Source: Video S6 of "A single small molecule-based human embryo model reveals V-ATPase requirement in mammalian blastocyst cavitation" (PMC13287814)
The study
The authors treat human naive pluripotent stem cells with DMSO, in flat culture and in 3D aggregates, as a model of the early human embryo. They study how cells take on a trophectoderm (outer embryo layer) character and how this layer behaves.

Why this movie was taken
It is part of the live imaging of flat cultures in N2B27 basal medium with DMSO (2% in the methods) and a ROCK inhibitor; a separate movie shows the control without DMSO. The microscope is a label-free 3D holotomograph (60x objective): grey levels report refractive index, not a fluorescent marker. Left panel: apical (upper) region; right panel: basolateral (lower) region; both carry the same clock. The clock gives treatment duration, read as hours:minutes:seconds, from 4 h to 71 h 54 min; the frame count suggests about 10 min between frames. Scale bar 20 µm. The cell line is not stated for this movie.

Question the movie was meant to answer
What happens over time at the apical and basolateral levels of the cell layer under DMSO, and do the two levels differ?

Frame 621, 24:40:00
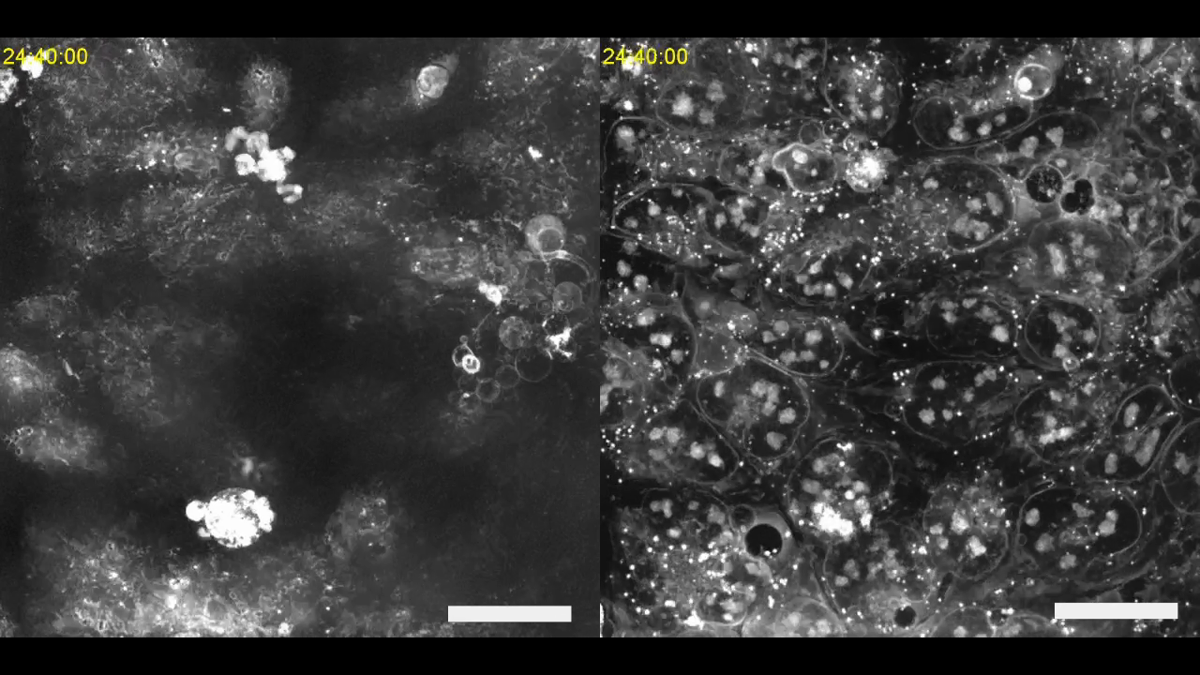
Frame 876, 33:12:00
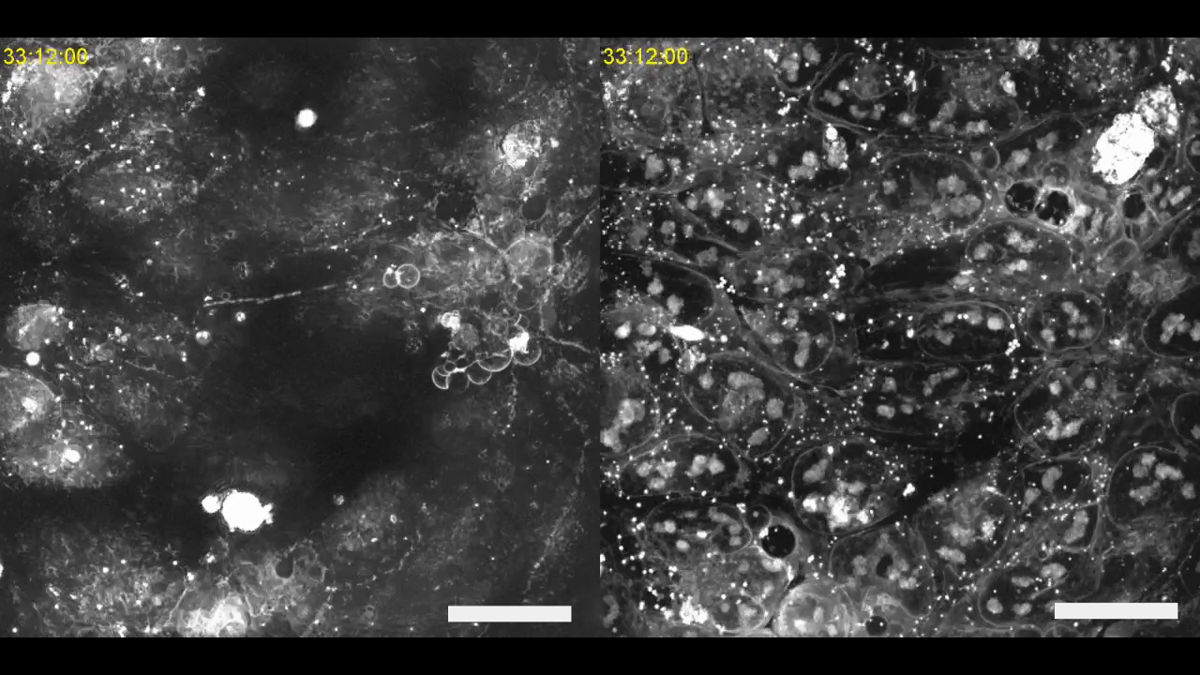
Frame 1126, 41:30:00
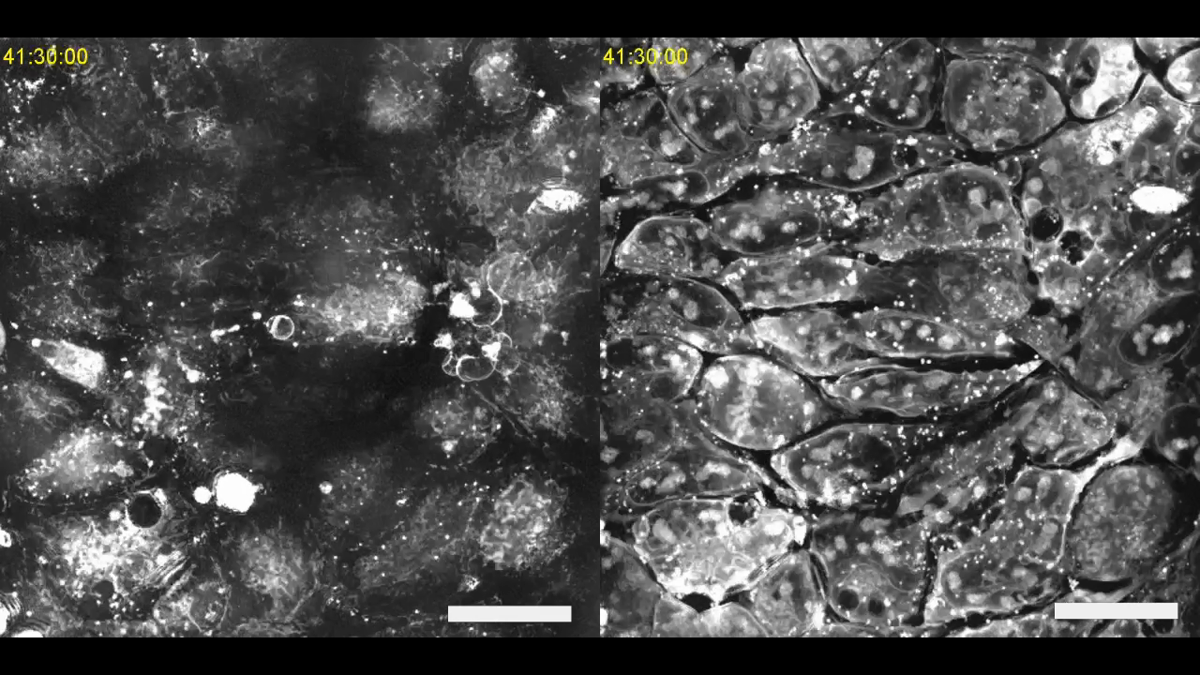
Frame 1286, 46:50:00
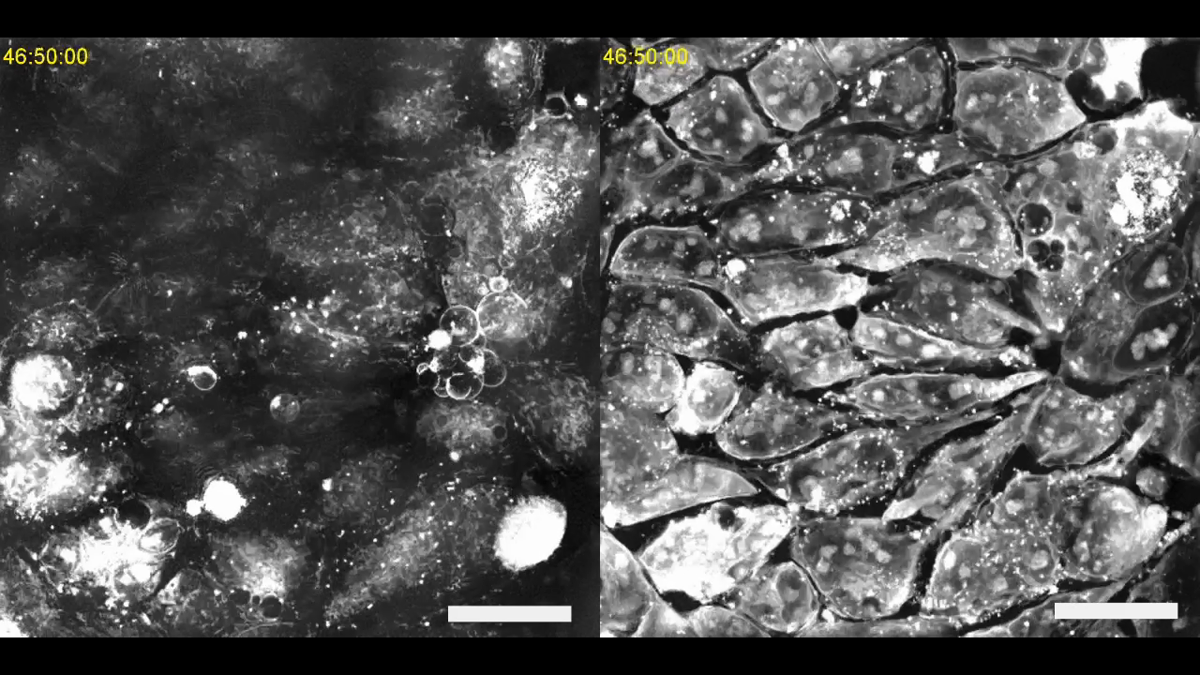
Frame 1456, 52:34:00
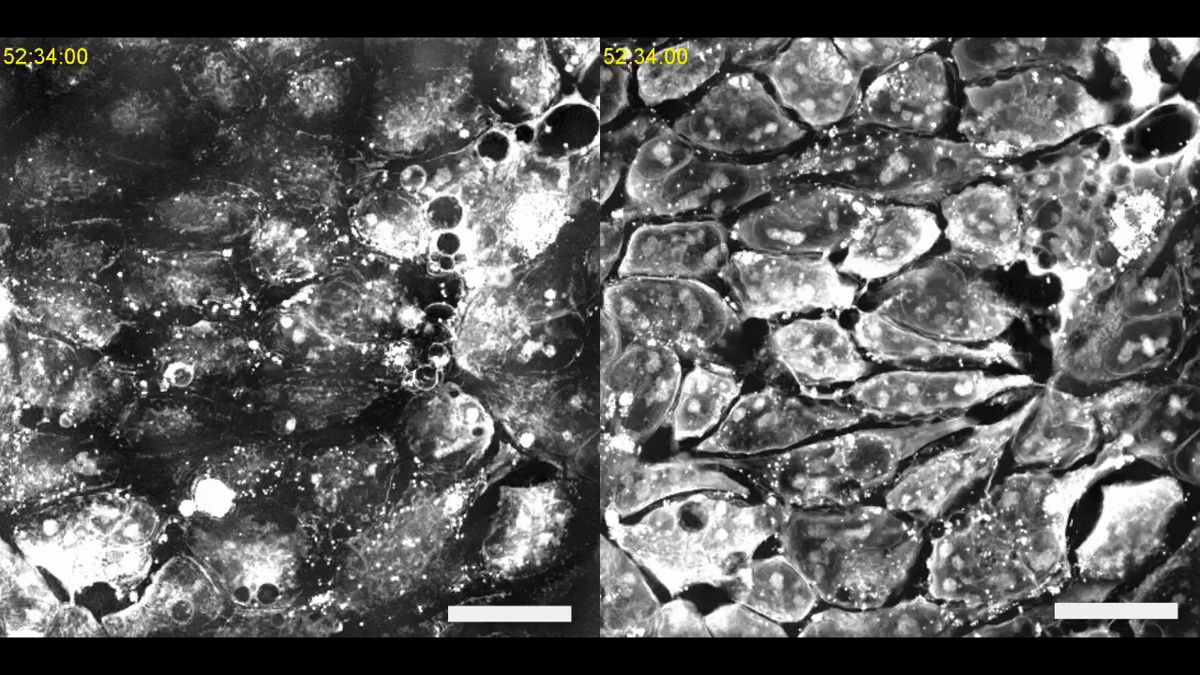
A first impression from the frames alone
A long-lived apical vesicle cluster marks the future pocket site about a day ahead. Seen: pale thin-walled vesicles gather at one apical place by about 23-25 h and stay there. The tapered cells later meet at a node beneath this cluster, and the pocket opens there at 50:42. Inference: the cluster may mark a special apical site, such as a multicellular vertex, an old death or extrusion scar, or a secretory patch, which then becomes the weak point or lumen initiation site. Coincidence in one field is possible.

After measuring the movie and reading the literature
Bubble cluster beside one early fluid pocket
In one culture field, pale thin-walled bubbles lay over the cell layer for more than a day and one later fluid pocket, plus a small gap that joined it, opened close by, but a single case cannot show that the bubbles mark the spot.

First, what could not be done: asking whether bubble clusters predict pocket sites needs many clusters and many pockets. This movie has one cluster, and no other opened movie shows the apical level before 49 h. The claim is therefore untested.

The bubbles are real. Thin-walled rings appear at the right of the apical panel from about 17-18 h beside bright debris, and form an arc at right centre by 23 h. They last until about 60 h, and a circle detector finds most of its hits there. The cell arrangement below is real too: cells taper towards a node that is the strongest radial focus in the field at 37-38.5 h and 50-52 h.

The link is weaker than first stated. The rings drift about 15 um left in 27 h while the node, traced back by optical flow, moves much less; at 24 h they are about 8 um apart. The main pocket opens at 50.4 h, 12.6 um from the rings, between a dividing cell and a vacuolated cell, and joins the node gap by 55 h. Of nine listed gap entries, two (which merge) are within 13 um of the rings and seven are 29-75 um away. A pocket as close as the main one would be expected by chance in roughly a quarter to two fifths of such fields (my arithmetic).

Some measurements go against this sceptical reading. The small node gap at 46-47 h is only 2.5 um from the rings, which chance gives about 2% of the time over nine sites. At 23-25 h the highest radial score is about 3.6 um from the ring median, though weak and at the edge of the search window. A separate debris ball also lies about 3 um from a radial focus at 43-47 h, without a gap opening there. These suggest that remains and cell convergence may go together, either because loose material collects in crevices or because it marks a site.

What is seen is a cluster, its drift, a node and a pocket. That the rings are blebs or remains of dying cells is inferred; no membrane or death label was used. A true marking role keeps about one chance in ten.

The source paper describes basolateral blebs merging into cysts but not this cluster. The nearest opened paper shows vesicles released into contacts at lumen onset in mouse embryos.

A fair test needs several fields imaged from 20 to 55 h with an apical plane, ring clusters mapped before pockets are scored, and membrane and cell-death labels.

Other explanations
1. Special apical site (vertex, extrusion scar, secretory patch) that becomes the weak point. For: 2.5 um to the node gap at 46-47 h; arrival before the node; possible early radial focus at 24 h. Against: n = 1 cluster, drift relative to the node, main pocket 12.6 um off, 7 of 9 gap entries without a cluster. About 10%.
2. Common cause: converging cells make an apical crevice in which loose vesicles collect. For: rings approach the traced node from 24 to 40 h as convergence rises. The long-lived debris ball near (220,500) also lies about 3 um from the field's highest radial score at frames 1140-1300, (195-201, 513-517), as expected if debris collects over foci; that also fits rival 1. Against: no z-stack, crevice not measured, and no gap opened there in the list. About 25%.
3. The long-standing vacuolated cell or the dividing neighbour sets the pocket position. For: the 50 h pocket opens between them. Against: n = 1, not separable from chance; may act together with any of the above.
4. Optical or splicing artefact. Against: rings are trackable for hours and differ in size; no duplicate frames. Under 5%.

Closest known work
Nearest opened: PMC6912163 (passages). Mouse blastocyst; cytoplasmic vesicles are released into intercellular space at lumen onset, and many early microlumina carry apical proteins. Same: vesicles linked to early lumen sites. Differs: released at cell contacts at the time of opening, not large rings over the apical surface a day ahead.
PMC13287814 (source, opened in part): basolateral microlumens coalesce; nothing found on an apical cluster.
PMC10656516 (opened, passages): hydraulic blisters nucleate widely in adhered vesicles and coarsen; shows that pockets need no pre-marked spot. Synthetic membranes.
PMC7810754 (abstract only): apoptotic extrusion sealed by neighbours; no lumen.
PMC13547361 (abstract only): apical lumens from large vacuolar compartments; not basolateral.
Left as new: only a single-field description of an apical ring cluster near one node and pocket. Eight searches found no report of such clusters predicting pocket sites.

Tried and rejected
Dark-threshold map before about 43 h: mostly nuclei and dark cytoplasm, not used for onset. Circle detections before frame 400: mostly the lobed vacuole, clock text and debris. Whole-layer apical drift as the cause of ring movement: rejected as too broad, since the apical debris at left moved only about 28 px while the ring track moved about 109 px, so the drift is local. Debris as a pocket marker: no gap entry lies beside the debris ball, though a radial focus does. My first version of this report called the finding an artefact, and said the node's radial pattern was absent before 34 h without giving the early field maximum near the rings; both are corrected here.

